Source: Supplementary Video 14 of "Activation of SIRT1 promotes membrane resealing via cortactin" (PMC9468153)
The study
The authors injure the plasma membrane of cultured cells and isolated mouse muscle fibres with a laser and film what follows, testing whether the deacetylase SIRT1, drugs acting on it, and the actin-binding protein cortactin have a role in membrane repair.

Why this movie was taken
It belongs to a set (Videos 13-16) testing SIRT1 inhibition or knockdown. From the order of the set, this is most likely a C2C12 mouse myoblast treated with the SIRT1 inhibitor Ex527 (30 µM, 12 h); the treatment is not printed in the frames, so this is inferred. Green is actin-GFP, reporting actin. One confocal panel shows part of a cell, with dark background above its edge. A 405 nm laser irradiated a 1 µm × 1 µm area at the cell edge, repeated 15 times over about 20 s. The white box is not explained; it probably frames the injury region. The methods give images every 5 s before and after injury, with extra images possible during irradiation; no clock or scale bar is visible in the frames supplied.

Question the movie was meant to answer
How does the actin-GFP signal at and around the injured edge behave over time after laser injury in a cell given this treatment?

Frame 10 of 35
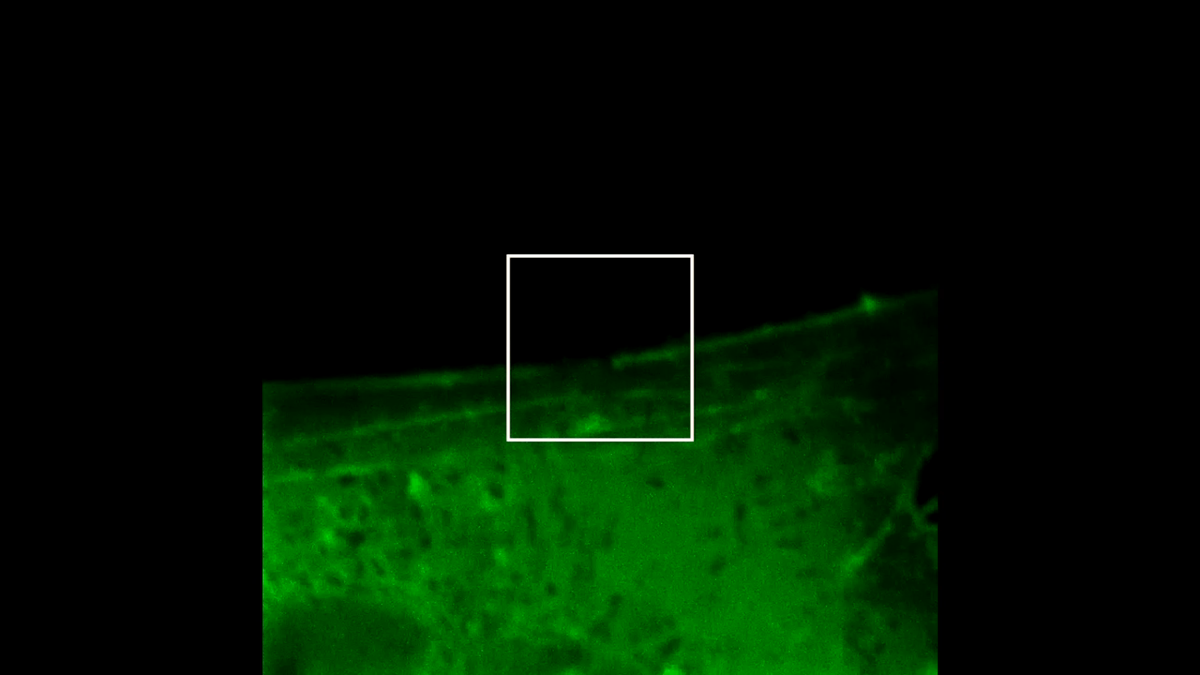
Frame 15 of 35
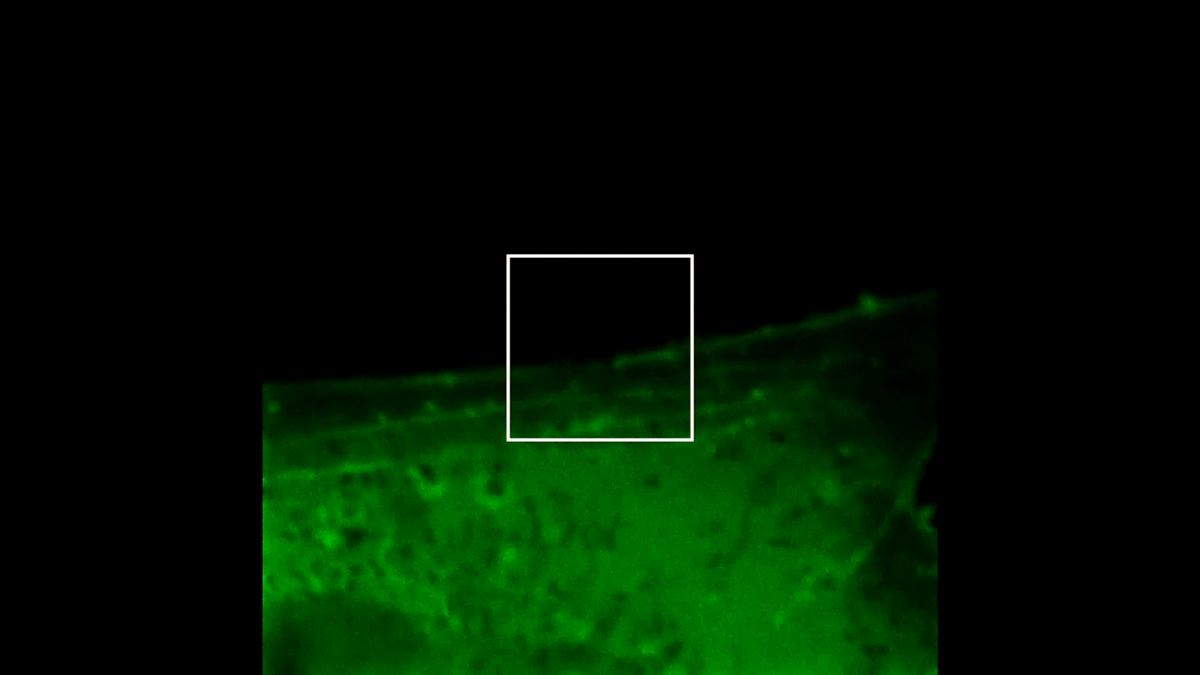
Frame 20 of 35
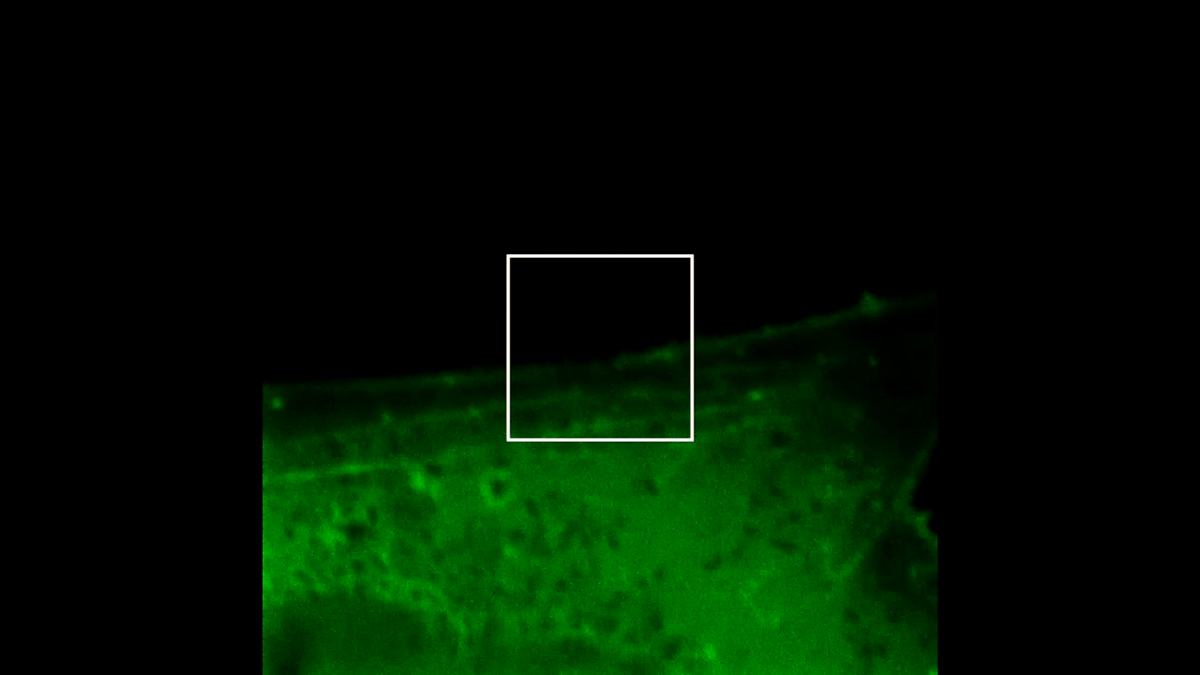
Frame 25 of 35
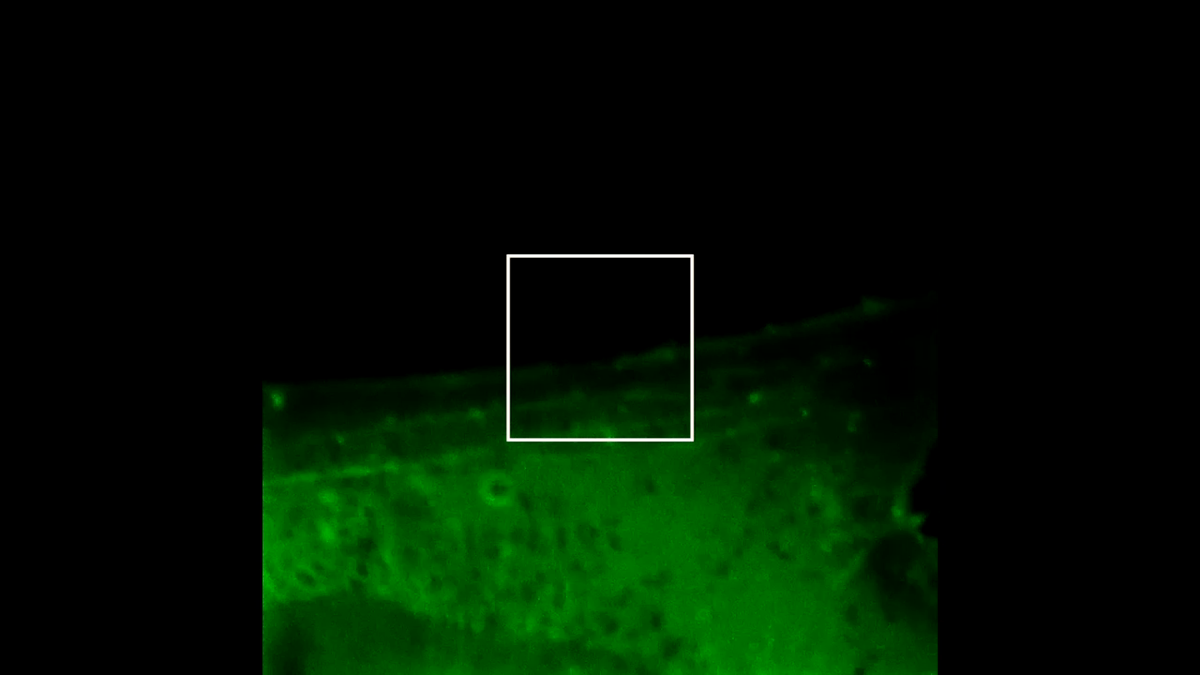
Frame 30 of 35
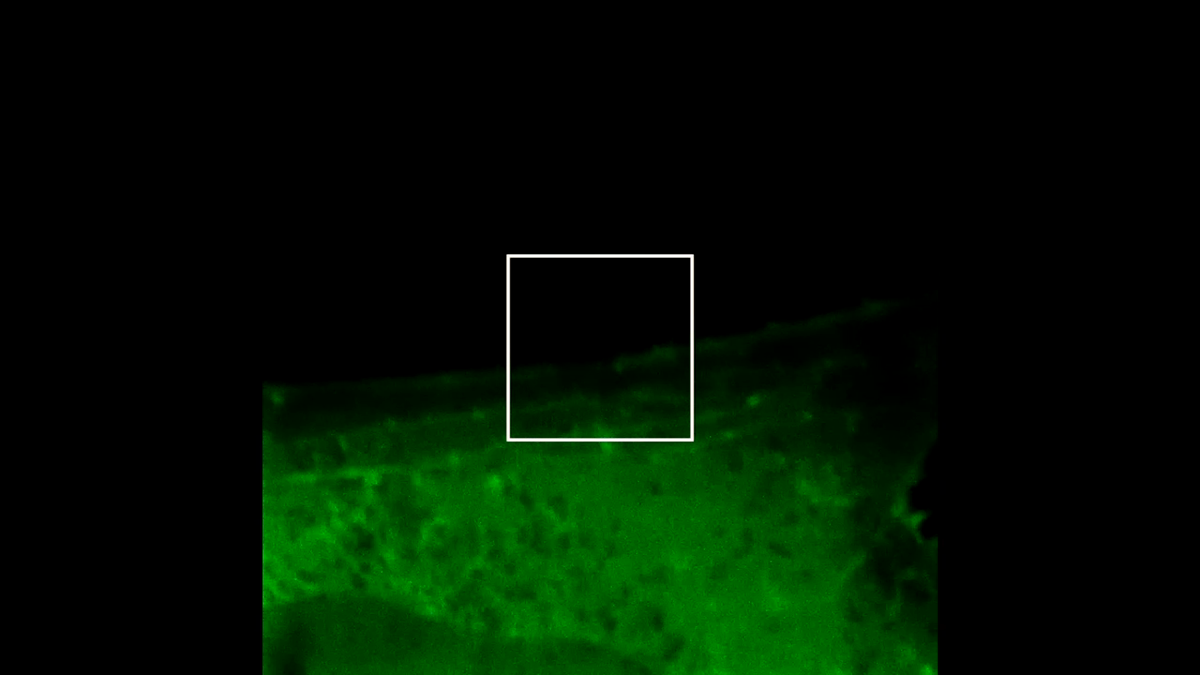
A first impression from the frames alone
An actin coat closes around one body, persists, then opens on one side and collapses to a clump beside it. Frames: a body partly edged by actin from before the laser is cupped (about 10-16), enclosed by an even ring (about 17-25), then the ring opens on one side (26-27) and leaves a crescent that condenses to a compact clump (28-30), with dark bodies just beyond the open side. Knowledge: actin shells on beads and vesicles can break symmetry and push their cargo, and actin coats can also compress a vesicle or form briefly on macropinosomes, endosomes or mitochondria. Inference: the one-sided opening looks more like symmetry breaking or expulsion of the body than uniform coat loss. A partial coat predates the laser, so triggering by injury is not shown, but later closure could still be modulated by it.

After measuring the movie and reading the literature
Small body seems to leave its actin shell
In one wounded mouse muscle-precursor cell, actin closed into a ring round one small body away from the wound, tightened and opened on one side, leaving a clump while a dark spot that may be the same body ended up about half a micrometre away on the open side.

The movie follows actin in a C2C12 myoblast after a laser wound. The paper's Ex527 panel in Fig 3c resembles the movie's white box, supporting the inferred treatment. The event lies below that box, outside the published crop.

What is seen is one closed ring in one cell. A dark, round body has actin along it before the laser. The actin forms a cup open toward the cell edge (frames 10-16), closes into a ring (17-24), opens to the right (25-27), and becomes a clump (28-30). At frame 23 every sector is at least 1.34 times cytoplasm; at 27 the right-hand sectors are 1.02 and 0.91 while the left is 1.53. A neighbouring dark body exaggerates the earlier gap. Bleaching is smooth and no splice falls here.

What happened to the body is less certain. The tests that would settle it, an organelle marker and z-stacks, cannot be run. The ring tightens from 15 to 12 px radius and lumen darkness falls almost tenfold before and during the opening, as collapse or a focal change would give. Against that, a dark minimum moves step by step 16 px, roughly 0.5 um, toward the opening, nearly fades at frame 27, then regains contrast and remains. Of 37 dark bodies linked over the same frames, the median shift was 4 px and this was the only one to move 14 px or more. That comparison was made after seeing the event and 18 of 55 bodies could not be linked. Dark bodies are also common, so a substitute is possible. The outer dark body was there beforehand and stays put. A second body nearby shows a cup becoming clumps as body and actin separate, but its ring never closed. I put exit through the gap at about even odds, ahead of collapse and of a focal change.

Injury is not shown to be the trigger: the partial coat predates it, and no unirradiated cell is available. The full sequence appeared in 0 of 5 other movies, by a weak search.

The source paper measures actin at the wound; I found no mention of coated bodies in what I opened, though several supplementary pages were not viewed. The behaviour is known elsewhere: macropinosomes escape through gaps in an actin coat and leave it behind (PMC8590015), and actin clouds on mitochondria break symmetry into comet tails (PMC11076292). What is left as new is only the setting, in one body of one cell.

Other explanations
1. Compression or collapse in place, with another dark body then seen alongside (about 25%). For: ring and lumen shrink and fade, f18-26, and actin fills the old lumen (a check kymographs). Against: stepwise movement of one minimum and none listed at the destination beforehand.
2. Shell crossing the focal plane (about 20%). For: one plane, shrinking ring, fading lumen. Against: one-sided opening, bright clump, neighbouring bodies still visible. Needs z-stacks.
3. Codec, bleaching or drift artefact (under 5%). Against: smooth bleaching and no splice, near-zero mean shift.
Separate questions of cause: (a) the wound as trigger of coat onset is unlikely, because a partial coat is present in f1-2; an effect on later closure is untested. (b) An Ex527/SIRT1 effect cannot be tested from one cell.

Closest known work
NEAREST, opened: PMC8590015, Phafin2 and macropinosomes. Newly formed macropinosomes carry a dense actin coat; gaps open in it, vesicles are squeezed through and leave the coat behind; without Phafin2 they stay coated and collapse. Same: coat, one-sided gap, exit, coat left behind. Differs: vesicles were marked there; here unmarked, one body, in an irradiated Ex527-treated myoblast. Left as new: only the setting, plus the closed-ring tightening seen in one body.
Opened: PMC11076292. Actin clouds enclosing mitochondria break symmetry into comet tails in metaphase, and in interphase after nocodazole. Same: enclosure then symmetry breaking. Differs: marked mitochondria, sustained motility.
Abstract only: PMC5056443 (actin cycling on mitochondria); PMC5932465 (MYO6 actin cages on damaged mitochondria); PMC12550048 (damage-induced peri-mitochondrial actin); PMC6700138 (actin coat compression on fused secretory vesicles).
None of 7 searches returned this in laser-wounded myoblasts.

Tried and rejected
The first darkness-centroid tracker lost the body at f27 and jumped to the static neighbour at (502,526); local-minimum tracking separates the two. The chance of a dark body within 12 px of a random point is about 40%, so an adjacent dark spot alone is not evidence; hence the displacement comparison, which was post hoc. The first ring search gave no output; the second found the main ring but also edges and the box. Candidates in Videos 13 and 15 followed over time were not ring-then-clump. Part of the early N gap is a neighbouring dark body. The outer dark body at (502,526), one of the 'dark bodies beyond the open side', was there before the opening and does not move, so it is not the cargo.

